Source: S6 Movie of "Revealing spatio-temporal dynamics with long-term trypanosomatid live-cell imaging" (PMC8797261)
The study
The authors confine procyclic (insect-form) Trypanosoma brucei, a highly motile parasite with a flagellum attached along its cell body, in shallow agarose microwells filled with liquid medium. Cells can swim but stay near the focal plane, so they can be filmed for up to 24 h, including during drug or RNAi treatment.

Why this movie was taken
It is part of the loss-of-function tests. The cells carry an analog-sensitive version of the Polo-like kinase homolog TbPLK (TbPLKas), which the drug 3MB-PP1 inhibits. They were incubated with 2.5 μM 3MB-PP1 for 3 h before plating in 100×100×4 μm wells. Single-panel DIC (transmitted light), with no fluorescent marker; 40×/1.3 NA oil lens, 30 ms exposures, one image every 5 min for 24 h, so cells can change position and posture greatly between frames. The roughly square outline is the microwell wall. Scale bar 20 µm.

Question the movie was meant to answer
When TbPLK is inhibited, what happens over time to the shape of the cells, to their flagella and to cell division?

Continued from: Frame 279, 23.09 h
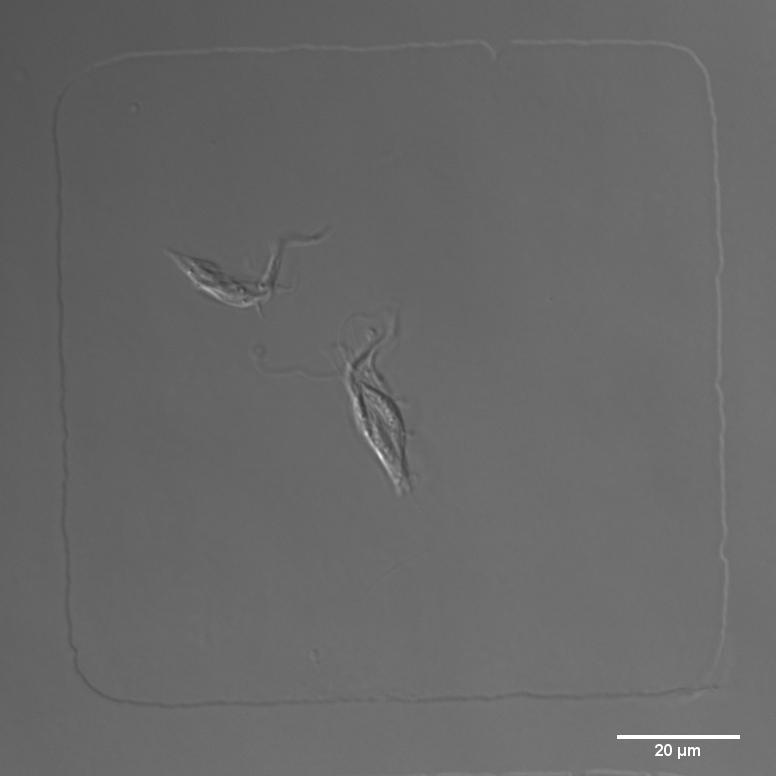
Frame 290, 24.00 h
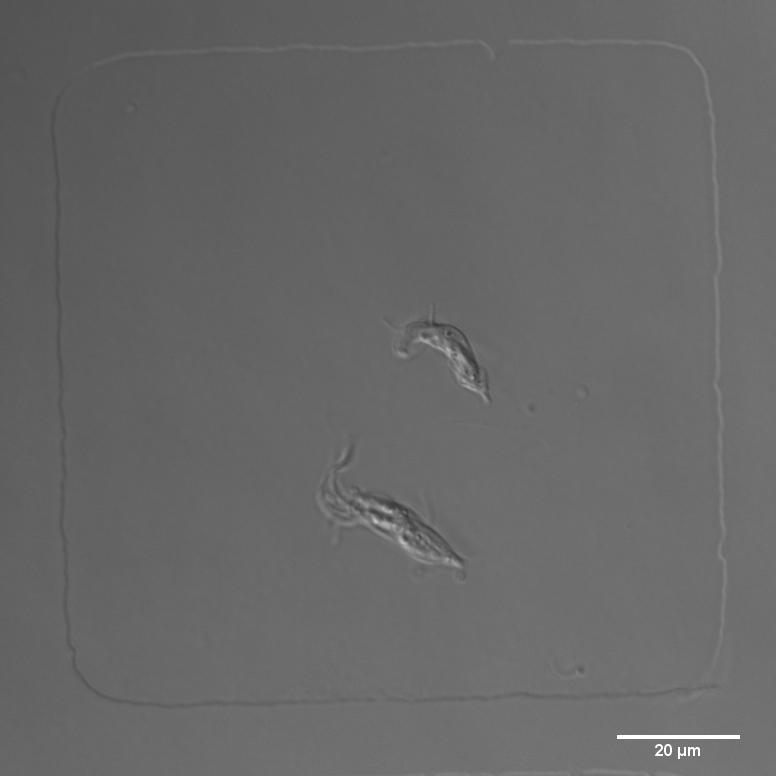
Both trypanosomes end the movie as swimming, undivided cells with unattached flagella, after at least 27 h in drug. The slimmer cell covered nearly 100 µm between 23.25 and 23.42 h, so its motor machinery still works, probably driven by the old, attached flagellum.

The ring-ended filament was again beside the larger cell at 23.25 h, after that cell had moved more than 30 µm, so it was probably snagged and dragged along. By 23.58 h a similar filament lay near the wall, joined to neither cell, and at 23.83–23.92 h one was touching the slimmer cell, so shed filaments keep catching on both.

The larger cell keeps threads at its bend, including a knobbed stalk at 23.83 h, and is about 7 µm wide, within the range of its recent views. Lengthwise ridges still run along its body as at 23.42 h, without opening into a furrow, so they are probably folds or bundled cytoskeleton. The slimmer cell still bears at least two spurs at its bend.

Together this fits flagellum assembly and cell growth continuing while FAZ extension and cytokinesis fail. DIC cannot show the FAZ or count nuclei, so the molecular step remains inferred.

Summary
A procyclic trypanosome normally extends a new flagellum and its FAZ together, and other work shows that this attachment helps position cleavage. Here two cells, already at least 3 h in 3MB-PP1, began tapered and swimming. From 0.25 h the larger one held out a loop with both ends on its body, and the slimmer one raised a loop by 2.16 h. These are probably new flagella without a FAZ whose tips were still tied to the old flagellum. By 3.99 h the larger cell's flagellum had a free tip. The slimmer cell's free flagellum reached about 15 µm by 7.22 h and was no longer at 10.96 h.

The larger cell widened from about 4–5 µm at the start to 7–8 µm after 18 h, and carried a tuft of threads from about 15.5 h. The slimmer cell thickened less and bore at least two spurs by the end. Loose filaments drifted in the medium from 16.19 h, probably from 15.94 h. Both cells had wavy anterior ends and still swam, probably driven by their old, attached flagella. There were still two cells at 24.00 h.

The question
The movie answers this largely. The cells enlarge, mostly after about 10–14 h, although posture and flattening affect apparent width. New flagella grow without lateral attachment (loops at 0.25–3.16 h, free filaments from 3.99 h), threads multiply on the larger cell (15.53 h) and some are shed (16.19 h). Neither cell divides in 24 h, at least 27 h in drug, and apparent furrows proved to be overlaps or probable folds. This movie has no control, but a companion movie of the study (S5) does: drug-insensitive cells sharing a well with a TbPLKas cell in the same 3MB-PP1 went from one to two by 4 h and four by 12 h, while the TbPLKas cell enlarged undivided. That argues against confinement or drug toxicity as the cause. With two cells and unknown starting cycle stages, the block is not quantified. DIC cannot show the FAZ, basal bodies or nuclei, so the failed step is inferred, though TbPLK knockdown is known to shorten the new FAZ and detach a flagellum of normal length (PMC7653357).

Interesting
The first sign of detachment is a loop, not a loose end. In procyclic cells the flagella connector can stay on the tip of a detached new flagellum (PMC1857822), so TbPLK inhibition may undo lateral attachment before tip attachment. I am moderately confident; a connector marker filmed from drug addition would test it.

Flagella, or long pieces of them, are shed: filaments lay more than 25 µm from either cell at 16.19, 19.02 and 21.67 h. I am confident of shedding but not of the parent cells, and shed pieces stick to cells again (21.43, 23.83 h), so threads on a cell late in the movie may not all be its own. Many end in knobs or rings, which could be membrane swellings or curled tips. Faster imaging with axonemal and membrane labels would show the break and sort these out.

The larger cell stayed at one wall from 7.31 to 13.45 h, and from 10.38 h the outer part of its filament kept the same place while the body swung. A free flagellum seems to tether the cell, by adhesion or snagging. On release a thread about 13 µm long appeared at its posterior tip within 5 min, more likely drawn-out membrane or a caught flagellum than growth. Video-rate imaging in passivated wells would test adhesion.

